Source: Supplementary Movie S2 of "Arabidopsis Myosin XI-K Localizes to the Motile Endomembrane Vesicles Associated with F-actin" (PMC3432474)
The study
The authors make a YFP-tagged version of the plant motor protein myosin XI-K and ask where it is in Arabidopsis cells and what cargo it carries. They also film compartment markers in plants with and without certain myosins.

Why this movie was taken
It is the normal-myosin control, from Columbia-0 (wild-type background) plants stably expressing SCAMP2-YFP, to be compared with a separate movie of the same marker in a triple myosin knockout (xi-k xi-1 xi-2). Leaf midvein epidermal cells, which are elongated, are filmed by confocal microscopy (Zeiss LSM 510, 63x 1.4 NA objective). Green is SCAMP2-YFP, a marker of post-Golgi secretory vesicle clusters; single vesicles are below the resolution of the light microscope. Single panel, 25 frames, 511 by 394 pixels. Frame interval, total duration and scale are not given; there is no printed clock or scale bar.

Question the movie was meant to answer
How do the SCAMP2-YFP-labelled structures behave over time in leaf midvein epidermal cells with normal myosins?

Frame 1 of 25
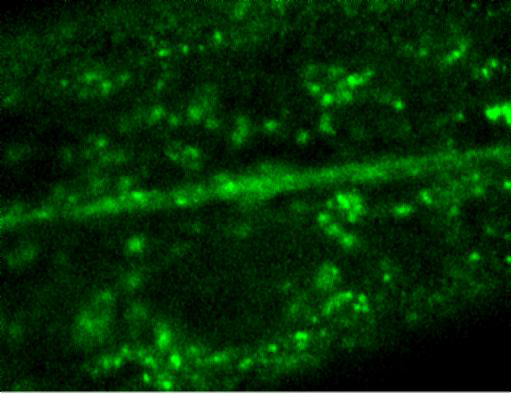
These elongated epidermal cells over the leaf midvein are secretory cells, each probably with a large central vacuole that confines the cytoplasm to a thin cortical layer and strands. SCAMP2 is a membrane-spanning protein of the late secretory pathway. Work in tobacco cells places it at the trans-Golgi network, on clusters of secretory vesicles that bud from it, and at the plasma membrane. Here SCAMP2-YFP marks many discrete bodies, from small puncta to larger aggregates; because single vesicles cannot be resolved, each spot is probably a vesicle cluster or trans-Golgi compartment. Some bodies gather in groups, while dark, marker-poor regions between them fit vacuole. The long, continuous labelled band running along the cell axis is more likely a thick cytoplasmic strand than a border between two cells: in the companion XI-K:YFP movie, a midvein cell is crossed lengthwise by several such strands. One frame cannot exclude a border. Bright bodies lie along it. I will call its two flanks the outline side, toward the cell's clear dark edge, and the opposite side.

In plant cells generally, long actin cables run through such strands and are the probable tracks for myosin XI-driven streaming (PMC2504477). With the motors intact, the movie tests how these bodies travel: how many move, along which paths, and how steadily. One frame shows their distribution but not their motion, so it serves as the starting map.

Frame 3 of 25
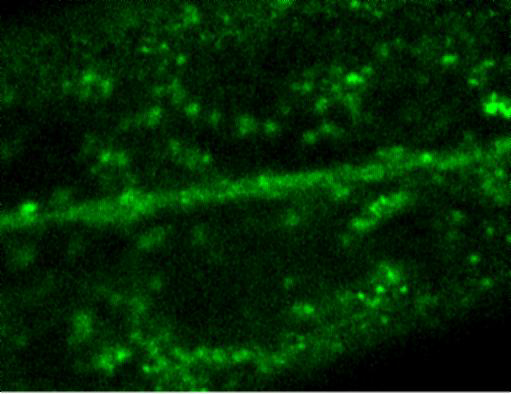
The SCAMP2 compartments are already moving, but unevenly: some groups travel while close neighbours hardly shift. On the outline side, a loose cluster beside the long strand rearranges into a narrow oblique file, as if its members were being drawn along a shared track, probably an actin bundle in a finer side strand. A second group nearer the cell's outer edge shifts the same way along the cell axis, keeping roughly together, which suggests cargo moving along a common bundle or carried in a local stream of cytoplasm. Meanwhile the large aggregate and several puncta on the opposite side, and a lone punctum on the outline side, stay almost in place, so drift of the whole leaf cannot explain the movement.

The long strand holds its position so far while bodies and thickenings along it change, so it carries mobile cytoplasm, whatever lies beneath. Myosin XI drive is the likely cause, though this control alone cannot prove it, and without a frame interval there is no speed.

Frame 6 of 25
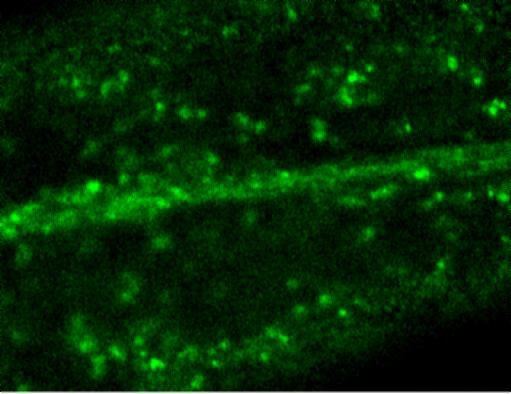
The outline side of the cell clears its oblique file of SCAMP2 compartments within a few frames, as expected if they were riding a shared track. The file first draws out into a longer, thinner line reaching toward the long strand, then breaks up, leaving separate bodies strung out beside it. One body stays parked near the file's old course in the last two frames, perhaps detached from its track or tethered there. The group near the outer edge also disperses, so travelling together is temporary. Identities are lost between frames, so final destinations are uncertain.

On the opposite side, the large aggregate and several paired bodies only jiggle in place, showing that compartments under the same conditions can be mobile or held. The strand thickens toward one end and partly resolves into parallel layers, probably as streaming cytoplasm separates around more than one actin bundle, though a slight focus change could contribute. Rapid release beside stationary neighbours fits intermittent myosin-driven transport, without identifying the motor.

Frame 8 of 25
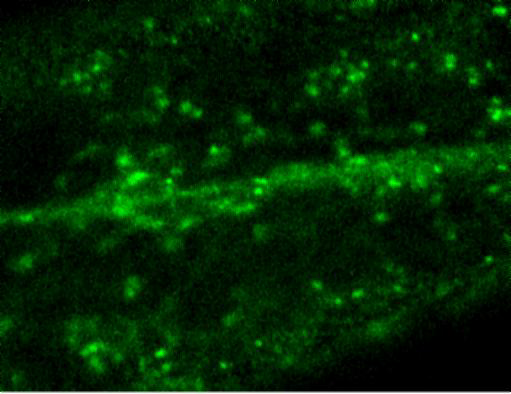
The cytoplasm along the long strand is being strongly redistributed, and SCAMP2 compartments are shifting with it. One end of the strand, broad and crowded with bodies two frames ago, thins to a narrow line. Further along, it opens into diverging strands separated by marker-poor gaps, probably vacuole, while the far end broadens and gathers bodies. This suggests streaming cytoplasm moving along branching actin bundles, although the frames are too far apart to follow individual bodies or assign one flow direction. Such splitting and remodelling is what a cytoplasmic strand does and is hard to reconcile with a simple line of two plasma membranes along a wall.

On the opposite side, the large aggregate loosens into separate puncta without leaving its place, so it looks like a loose gathering of compartments rather than one body. Nearby pairs, and a body on the outline side, barely move. That contrast again fits local, probably myosin-driven transport rather than leaf drift.

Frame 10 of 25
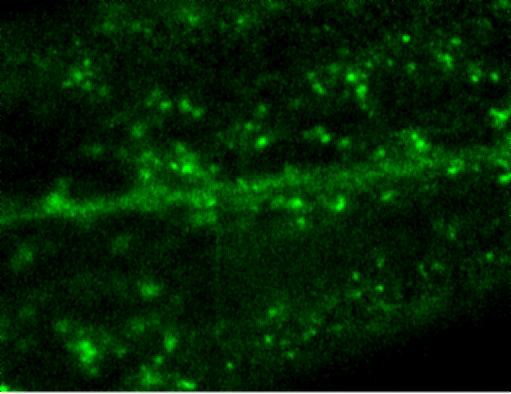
The cytoplasm along the long strand pulls back together as quickly as it spread. The diverging branches close up over two frames, leaving a narrower band, and the crowded far end thins with only a few separate SCAMP2 compartments beside it. A cluster builds at the opposite end. This fits streaming that keeps reshaping a cytoplasmic strand around a bundle core that has not yet shifted, and it does not require a wall beneath.

On the opposite side of the strand, a short file of puncta lines up parallel to it for one frame and is gone in the next, when a compact cluster sits near its former course. The compartments may have gathered from that file, probably along an actin bundle, but their identities cannot be followed.

One body on the outline side creeps slowly along the cell axis while another nearby stays put, as does a pair on the opposite side. SCAMP2 compartments therefore show a range of behaviour, from held to slow to rapidly rearranged, consistent with variable engagement with myosin-driven transport or streaming.

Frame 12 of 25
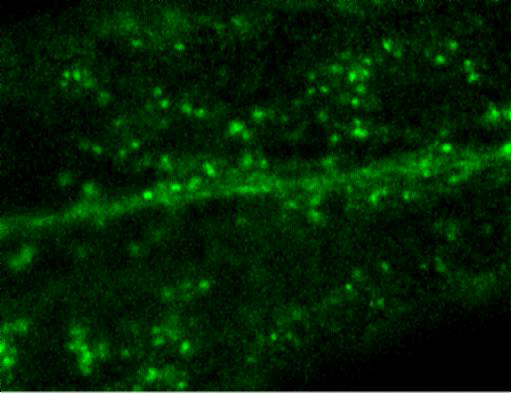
The opposite side of the cell redistributes a crowd of SCAMP2 compartments beside the long strand, again within two frames. A crowd that had gathered against the strand first loosens into scattered puncta amid diffuse label. A spaced row of separate bodies then lies along that flank of the strand, as expected if compartments spread along an actin bundle there, although I cannot show they are the same bodies. The swelling near one end of the strand also flattens out, so such accumulations seem to be temporary stops rather than fixed sites.

On the outline side, the body that had crept along the axis gives way to a loose group and then a short row, so it was probably several compartments, or new ones joined it. Another cluster builds where that side of the cell leaves the field, probably by arrival along the cell.

A nearby pair on the opposite side hardly moves throughout, so local transport or streaming, probably myosin-dependent, still fits better than leaf drift.

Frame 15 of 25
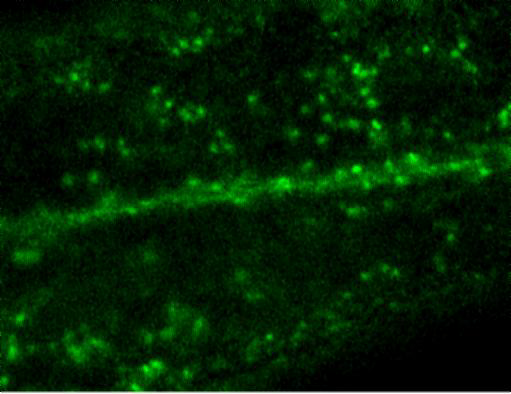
The opposite side of the cell breaks up one of its SCAMP2 gatherings in steps. The compact group near the middle of the field draws out into a short oblique file, then separates into single bodies, at least two of which barely move afterwards. That sequence suggests brief travel along a shared actin bundle followed by arrest, probably as compartments lose their motor attachment or become tethered.

Just across the long strand, a body stays put for three frames and is missing in the fourth, when an elongated body lies further along the axis. This could be a stop-and-go run, though a different compartment may have arrived. The strand's diffuse flank contracts, and bodies become strung along its other half, so cytoplasm and cargo are still redistributing together.

On the outline side, the short row keeps creeping along the axis, while an elongated body close to the strand turns without leaving its place, so it may be held loosely. The cluster where that side leaves the field thins, making it another temporary stop.

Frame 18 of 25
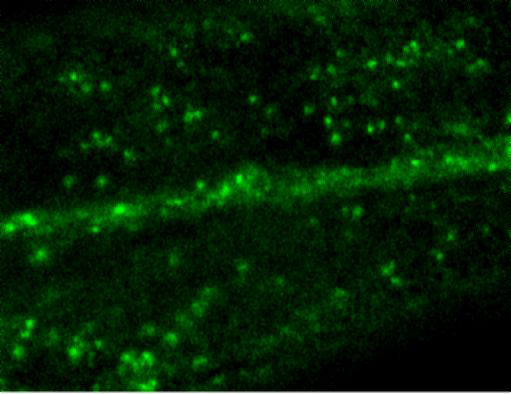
The opposite side of the cell turns a crosswise file of SCAMP2 compartments into rows running mostly along the long axis. The file loses its order within one frame, when an elongated signal lies near its lower end; this could be a tight group or one body smeared by moving during the scan. A short arc of puncta follows there, then separate bodies, while a looser oblique row forms farther from the strand. Redistribution onto lengthwise actin bundles would explain this, though individual identities are lost. Another group near the far edge also breaks up.

The long strand's cytoplasm fans toward that side and draws back in the next frame, when a different swelling packed with compartments appears midway along it. These short-lived bulges fit variable streaming, but do not yet show a flow direction. The strand itself now lies slightly nearer the outline side, by roughly a quarter of its width since the early frames, while its neighbours have not shifted with it.

On the outline side, the leading body of the creeping row has halted, a separate row farther along stays put and then tightens into a close pair, and a new oblique file assembles behind them. A lone punctum on the opposite side holds its place throughout, again favouring local transport, probably myosin-dependent, over leaf drift.

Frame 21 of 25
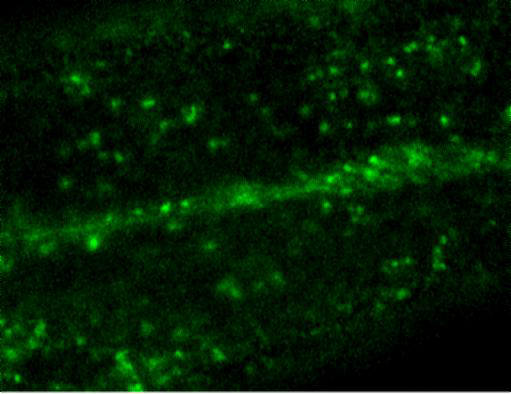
The long strand swings sideways while its cytoplasm carries a packed swelling along it. The bulge that appeared midway at the last note shifts a little in the first frame, then takes two larger steps along the axis, with SCAMP2 compartments changing arrangement within it. Behind the bulge the strand narrows and has moved toward the outline side by roughly half its width or more, while ahead of the bulge it lies where it was. Compartments beside it on the opposite side stay almost in place, so this is not leaf drift, and a wall could not bend this way; a focus shift over a slanted wall is less likely because those neighbours stay sharp. The moving band is therefore most likely a cytoplasmic strand inside one cell, probably displaced as its actin bundles are pulled or slide.

The bulge fits a bolus of streaming cytoplasm, probably driven by myosin-dependent movement along those bundles, though separate accumulations at successive sites remain possible. A smaller thickening remains near the starting region.

On the outline side, the oblique file blurs into a faint streak for one frame, then gives way to loose groups slightly further along, consistent with renewed travel. Beside the strand, a body pauses, then probably advances the same way as the bulge.

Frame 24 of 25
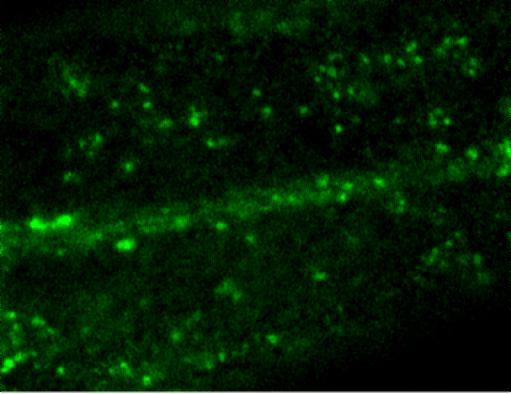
The long strand keeps sending cytoplasm and SCAMP2 compartments one way along the cell axis. The packed bulge moves on and is gone from its path, with bodies collecting where the strand leaves the field. The smaller thickening behind it advances in two similar steps and then loosens into separate bodies. At the opposite end, an unusually bright aggregate enters and resolves into a close pair slightly further along. Successive loads on one heading favour sustained streaming over separate accumulations, probably driven by myosin XI on actin bundles of shared polarity.

The sideways shift spreads after the bulge: most of the strand now lies about one full width nearer the outline side than in the early frames. Strand repositioning and cargo flow therefore happen together, though the movie does not show which drives which.

On the outline side, a body beside the strand and probably two others farther from it creep the same way as the loads in uneven steps, covering about a third of the thickening's distance per frame. They may engage motors intermittently or sit in slower cytoplasm. A compact group between them stays put, as does the loose aggregate on the opposite side, so leaf drift cannot explain the difference.

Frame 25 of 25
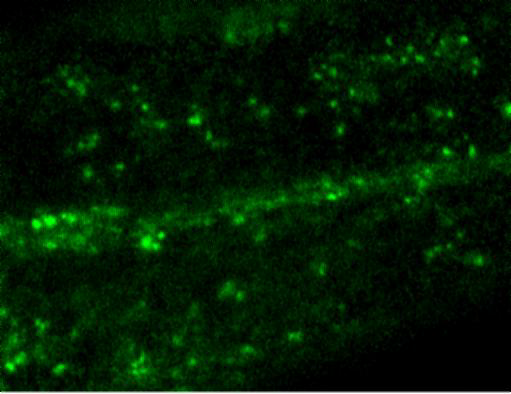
The trailing stretch of the long strand, where new loads enter the field, stalls part of its cargo instead of carrying it on. The bright pair of SCAMP2 compartments gives way to a row of at least three bodies, its trailing end almost unmoved, while the cytoplasm around it swells into two layers packed with further puncta. New cargo is probably arriving faster than it leaves, so successive loads do not advance steadily. At the other end, the accumulated bodies have gone, probably carried out of view. The strand keeps most of its sideways displacement, so this was a lasting repositioning within the movie rather than a flicker.

Beside the strand, the bright body on the outline side steps the same way and resolves into three, so it was a cluster. Two probable bodies farther out also advance, while the compact group between them and several groups on the opposite side hold still.

With normal myosins, SCAMP2 compartments therefore cluster, separate, pause and run along the cell axis, and the strand that carries them moves too. Intermittent myosin XI transport plus streaming would explain this, but proof that these motors are required must come from the triple-knockout comparison.

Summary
In plant cells, myosin XI motors on actin bundles are known to carry membrane compartments and drive cytoplasmic streaming, and long actin cables run through cytoplasmic strands (PMC2504477). SCAMP2-YFP here marks bodies that are probably trans-Golgi compartments or secretory vesicle clusters. The long labelled band is most likely a cytoplasmic strand within one cell, because it moves sideways past stationary neighbours. No frame interval is given, so times are frame numbers. Overall signal fades by about 40%, so slow dimming carries no biology.

From frames 1 to 6, the outline side of the cell draws a cluster into an oblique file, then disperses it. By frame 8, the strand splays into branches; by frame 10 these close. From frames 10 to 18, compartments gather, form short files and scatter, while transient bulges appear along the strand. From about frames 18 to 24, packed bulges advance one way along the axis, with slower bodies beside them, and the strand shifts sideways by about its own width. At frame 25, a newly entered load partly stalls as the cytoplasm around it swells.

Throughout, some groups on the opposite side hold their places, so leaf drift cannot explain the motion. Motor-driven transport and streaming probably do.

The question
With normal myosins, SCAMP2 compartments are mobile but uneven: they cluster, separate, form temporary files, pause and travel along the cell axis, while others only jiggle. The movie answers the question partly. It clearly shows local redistribution (frames 1–6 and 8–12) and held neighbours (throughout). On the opposite side, about a third of detected spots still have a spot at the same place one frame later, against about 8% by chance; after twelve frames the match is near chance, so most individual positions turn over even where groups persist. Directed movement along the strand is well supported but inferred from successive positions (frames 18–24), and frame 25 shows it is not steady. Speeds and run lengths cannot be measured without time and distance scales, and most identities are lost between frames. Dependence on myosin XI needs a time-matched comparison with the knockout movie.

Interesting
1. Some groups on the opposite side, including one near the far edge of the cell, keep their sites from frame 1 to 25 while their members rearrange. These could be tethering sites or cortical zones of fine actin, which a myosin XI head fragment does not label in other epidermal cells (PMC2504477). Persistence is fairly certain; the cause is a guess. Image actin and ER with SCAMP2, then depolymerise actin.

2. The strand moves sideways by about one width, first behind the travelling bulge and then along most of its length (frames 18–24), while bodies beside it creep at about a third of the rate of the thickening that trails the bulge. Flow may pull its bundles, or sliding bundles may carry the strand. The displacement is well supported; the mechanism is a guess, and a focus shift over a slanted structure is a less likely alternative. Film actin, tonoplast and an inert cytoplasmic tracer in fast three-dimensional stacks.

3. Bright aggregates resolve into several bodies (frames 24–25), and the strand's bulges come and go. Compartments may associate briefly or simply crowd where flow slows. Separation is likely, although a focus change could mimic it. Photoconvert single aggregates and follow their members in fast three-dimensional stacks.

